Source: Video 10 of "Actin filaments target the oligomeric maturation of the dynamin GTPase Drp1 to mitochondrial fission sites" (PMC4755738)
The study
The authors use live-cell microscopy of cultured human osteosarcoma U2OS cells to study the dynamin-family GTPase Drp1, a cytosolic protein that binds the outer mitochondrial membrane and takes part in mitochondrial fission. They follow bright spots of Drp1 ('puncta', likely oligomers).

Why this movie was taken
It is one of the movies of live cells filmed by 3D structured illumination microscopy (3D-SIM), used to see Drp1 puncta and mitochondria at higher spatial resolution than confocal microscopy. The cells are the gDrp1-U2OS line, which stably expresses GFP-Drp1 with endogenous Drp1 partly suppressed by shRNA; no drug treatment is stated. Green is GFP-Drp1; red is transiently expressed Tom20-mCherry, which labels the outer mitochondrial membrane. Single panel, a small cropped region with both colours merged. One frame every 4.5 s, 8 frames; the printed clock (min:sec) runs from 00:00 to 00:31. Scale bar 1 µm.

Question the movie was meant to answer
How do Drp1 puncta behave over time relative to the mitochondria, in position and in shape?

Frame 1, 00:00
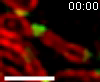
Drp1 is a GTPase that cycles between the cytosol and the outer mitochondrial membrane. There, receptors such as Mff retain it and it assembles into oligomers. Other work shows that these can wrap a tubule as rings or spirals and constrict it when GTP is hydrolysed, usually at sites already narrowed by ER and actin. Many assemblies never lead to fission, so the movie asks whether a punctum stays put, slides along the membrane or changes shape as it matures.

At the start, Drp1 is already concentrated at a few places on the mitochondria. The largest assembly, roughly 0.3 µm across, sits between two stretches of a mitochondrion, where Tom20-mCherry is weak. It spans much of the tubule's width but is lopsided, with its strongest GFP-Drp1 signal toward one side. This could be a constriction being encircled, or a gap between two mitochondria that are already separate; one frame cannot tell. Drp1 also caps the far tip of the same mitochondrion, possibly left from an earlier division, and weaker puncta lie along a neighbouring tubule. A flat Drp1 band lies where the rounded end of this mitochondrion meets the next one in an hourglass of Tom20. It is treated here as a contact with a neighbour, although a narrow neck within one mitochondrion would look the same. Tom20 outlines parts of the tubules as paired edges around a dark interior, so the outer membrane is partly resolved, but individual Drp1 rings are not.

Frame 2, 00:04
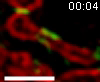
The main Drp1 assembly has advanced along its mitochondrion while spreading out: it now lies along both flanks of the tubule, rather than as one compact patch, and its distance from the Drp1 at the neighbour contact grows from about 0.5 to 0.7 µm. GFP-Drp1 forms two roughly parallel bands, each up to about 0.4 µm long and still stronger on one side, with weaker Tom20 between them. That Tom20 signal, joining the rounded end to the rest of the tubule, favours a narrowed but continuous mitochondrion over the gap considered earlier.

Two flanking bands are what a slice through a collar would give, but two separate patches would look similar. In 4.5 s, oligomers may have slid and redistributed over the membrane; the far segment's paired Tom20 edges move only about 0.1 µm, less than the Drp1, so carriage by the whole organelle does not explain the advance. Rotation or a change of focus could still contribute. The tubule is not clearly thinner, and nothing has divided.

Drp1 also persists between the rounded end and its neighbour as a flat band at their contact. Signal near the far tip lies farther out; whether it is the same cap is unclear.

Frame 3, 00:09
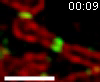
The main Drp1 assembly has condensed across the tubule: the two flanking bands are replaced by one dense patch, about 0.2 µm long and 0.3 µm wide, spanning nearly the full width. GFP-Drp1 is more even from side to side and its total signal is up by about a quarter, while Tom20 falls to roughly 60% of the flanking level beneath it and paired outer-membrane edges resume just beyond. This suits a collar gathering into a tighter one, probably by lateral association of Drp1 oligomers joined by some subunits from the cytosol. Rotation or refocusing could also merge the bands and brighten them.

The assembly also advances again, by about 0.25 µm in the field, whereas the neighbour contact moves about 0.1 µm and the far segment's Tom20 pattern hardly moves. Drp1 therefore probably slid along the tubule, ending about 0.15 µm farther from the contact and closer to the far segment's paired edges, though the outer membrane carries no fixed mark. In other work Drp1 oligomers diffuse along mitochondria and stall at narrowed sites (PMC13364638). The membrane segments remain aligned; the weak Tom20 could mean constriction or a break, so fission is unproven.

Drp1 at the neighbour contact persists. The distal cap is no longer evident, and the tubule now runs out of view, so that earlier "tip" may not have been a true end.

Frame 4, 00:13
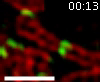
The main Drp1 assembly has reopened into a bent crescent, so the compaction at 00:09 was not a steady tightening. Its brightest part is now a knob on one flank, joined to a band that crosses the tubule and bends along the opposite edge, next to the paired Tom20 edges of the far segment. Oligomers may have rearranged on the membrane, or a tilted collar may be seen from another angle. The assembly is also about 0.15 µm farther from the Drp1 at the neighbour contact, continuing the earlier advance. It now abuts the far segment's paired edges, which have not moved forward with it; this favours sliding of Drp1 along the tubule over carriage by the mitochondrion, although those edges also depend on focus. The two segments remain aligned with no clear gap, so division is still unproven.

On the neighbouring mitochondrion, where GFP-Drp1 was faint, a band about 0.35 µm long now follows the outer membrane, and the punctum beside it is brighter. Cytosolic Drp1 may have been recruited, but that mitochondrion also moved and changed outline, so assemblies coming into focus are at least as likely.

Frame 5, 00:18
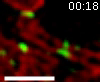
The main Drp1 assembly keeps its place but is rearranged again. The knob on one flank has become a band about 0.3 µm long following the outer membrane, with a short arm still rising across the tubule. The part that bent along the opposite edge is gone. A faint separate punctum now sits on that side, roughly 0.15 µm farther along the far segment. Part of the assembly may have split off and slid, or another oligomer may have come into focus. The distance to Drp1 at the neighbour contact barely changes, so the earlier shift has paused. Tom20 still leads into the site from both sides without a clear gap; fission is not evident.

On the neighbouring mitochondrion, the 0.4 µm Drp1 band is replaced by a brighter, compact punctum about 0.2 µm long, near the band's former end. Lateral gathering of oligomers would explain this, as would tubule rotation, since the surrounding membranes also changed. The adjacent punctum dims, by partial disassembly or defocus.

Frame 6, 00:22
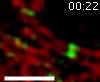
The main Drp1 assembly has gathered again into a dense, two-lobed patch about 0.3 µm across the tubule and 0.25 µm along it. The flank band and crossing arm are replaced by one bright lobe on each side, and the faint separate punctum is no longer distinct; a shoulder on one lobe lies where it was. The larger assembly, about 0.1 µm farther from the Drp1 at the neighbour contact, has advanced up to that spot, so the two probably merged. The spot held only about 5% of the signal, however, while the assembly brightens by about a quarter, so recruitment from the cytosol or better focus must supply most of the gain. A tilting collar could also look similar. Tom20 approaches from both sides and falls to about half of the flanking level at the patch without reaching background, which suits a narrowed tubule better than a resolved gap; fission remains unproven.

Drp1 at the neighbour contact loses about a third of its signal, so it changes too, by partial disassembly or defocus.

On the neighbouring mitochondrion, the compact punctum gives way to two dimmer spots, almost 0.2 µm apart along the outer membrane. Oligomers may have spread or partly disassembled, but the Tom20 outlines also changed, so refocusing is equally plausible.

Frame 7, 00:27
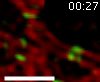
The main Drp1 assembly has opened from a dense patch into an incomplete ring about 0.3 µm across, so its second gathering, like the one at 00:09, did not last. GFP-Drp1 is dimmer and forms an arc, with one arm along an outer-membrane edge of the far segment, a bright lobe on the near side, and a weak spot leading to the opposite edge. Its interior is darker, with some Tom20. Drp1 probably spread over the shoulder where the far segment narrows, perhaps losing some subunits; a collar tilting toward the viewer would also look like this. The near segment's Tom20 still reaches the closed side of the arc, so separation is not evident.

The assembly and the Drp1 at the neighbour contact moved together, leaving their spacing almost unchanged: this is mostly carriage by the mitochondrion, and the relative shift has paused again.

On the neighbouring mitochondrion, one compact punctum replaces the two spots, and a brighter one lies beside it. Oligomers may have regrouped, but drift and refocusing make their identities uncertain.

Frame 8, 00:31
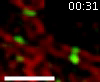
The main Drp1 assembly has closed up for a third time: the open arc becomes a solid bar about 0.35 µm across the tubule and only 0.2 µm along it. One flank carries a much brighter lobe and the other a dimmer one, so GFP-Drp1 is again concentrated but uneven, and its total signal recovers by about a fifth. Oligomers have probably gathered from the far segment's shoulder, perhaps with new subunits from the cytosol; a collar turning edge-on would look similar. Tom20 edges approach from both sides and continue at reduced level under the bar, so no fission is shown in these 31 s. The assembly persists on its mitochondrion while repeatedly changing shape.

The assembly hardly moves along the tubule; its spacing from the Drp1 at the neighbour contact grows by only about 0.07 µm, mostly because the contact shifts, which is too little to call sliding. The near segment's Tom20 outline is now patchy in between, with no Drp1 there, which suggests bending or defocus, and Tom20 has also faded over the movie.

On the neighbouring mitochondrion, the two puncta swap brightness, through subunit exchange or refocusing.

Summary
Drp1 cycles between the cytosol and the outer mitochondrial membrane. There it assembles into oligomers that, in other work, can encircle and constrict a tubule until it divides. Here one large GFP-Drp1 assembly stays on one mitochondrion for all 31 s, at an apparent narrowing, but moves along it, fastest in the first 13 s, and keeps changing shape. It is a compact patch at 00:00, flanking bands at 00:04 and a dense patch across the tubule at 00:09. It opens into a crescent (00:13) and then a flank band with a crossing arm, plus a faint separate spot (00:18). It gathers into two lobes (00:22), opens into an arc (00:27) and closes into an uneven bar (00:31). Its total signal rises by about a quarter at each closing (00:09, 00:22, 00:31), so oligomers probably rearrange, merge and exchange subunits on the membrane, although tilt and refocusing could contribute. A second Drp1 band persists where the mitochondrion meets its apparent neighbour. Tom20 continues on both sides of the main assembly and never drops to background beneath it, and no division is shown.

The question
The movie answers this largely. In position, the main Drp1 assembly remains associated with its mitochondrion in every frame but does not stay at one place on it. Its distance from Drp1 at the neighbour contact grows from about 0.5 µm (00:00) to 0.7 (00:04), 0.9 (00:09), 1.0 (00:13 and 00:18) and 1.25 µm (00:31), roughly 45 nm/s in the first 9 s and under 20 nm/s on average after that. Over those 9 s the far segment's Tom20 pattern shifts only about 0.1 µm while the Drp1 advances 0.5 µm toward it, so sliding along the tubule is favoured over carriage; stretching or tilting of the near segment may add to it, since the membrane has no fixed mark. In shape, change is clear: compare 00:09, 00:18, 00:22 and 00:31. The assembly reaches the faint spot of 00:18 by 00:22, which suggests merging but does not prove it. Whether these changes lead to fission is not answered.

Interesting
First, the main assembly repeatedly opens and recompacts without visible fission. Drp1 may undergo reversible attempts at constriction. The shape changes are clear, but their cause is uncertain, and sampling every 4.5 s, with motion during SIM acquisition, cannot establish a rhythm. The GFP tag itself makes Drp1 oligomers resist disassembly (PMC7479153), so untagged Drp1 could turn over faster. Faster imaging of wild-type and GTPase-deficient Drp1 with a matrix marker would help.

Second, Drp1 persists as a flat band in a Tom20 hourglass, losing about a third of its signal at 00:22, while the main assembly keeps changing form. It could be left from an earlier division, held by receptors at a contact, or encircle a narrow neck within one continuous mitochondrion. Persistence is fairly certain, function and membrane continuity are not. A matrix marker bleached on one side, with ER and Mff labels, would test this.

Third, the main assembly advances toward the far segment and then slows when it reaches that segment's paired outer-membrane edges. Other work reports Drp1 oligomers diffusing along mitochondria and stalling at narrowed sites (PMC13364638), and the same may be happening here. Confidence in sliding is moderate for the first 9 s and low afterwards, when the Tom20 pattern is harder to follow. Photoactivated marks on the outer membrane, with microtubules depolymerised in parallel, would separate sliding from stretching.

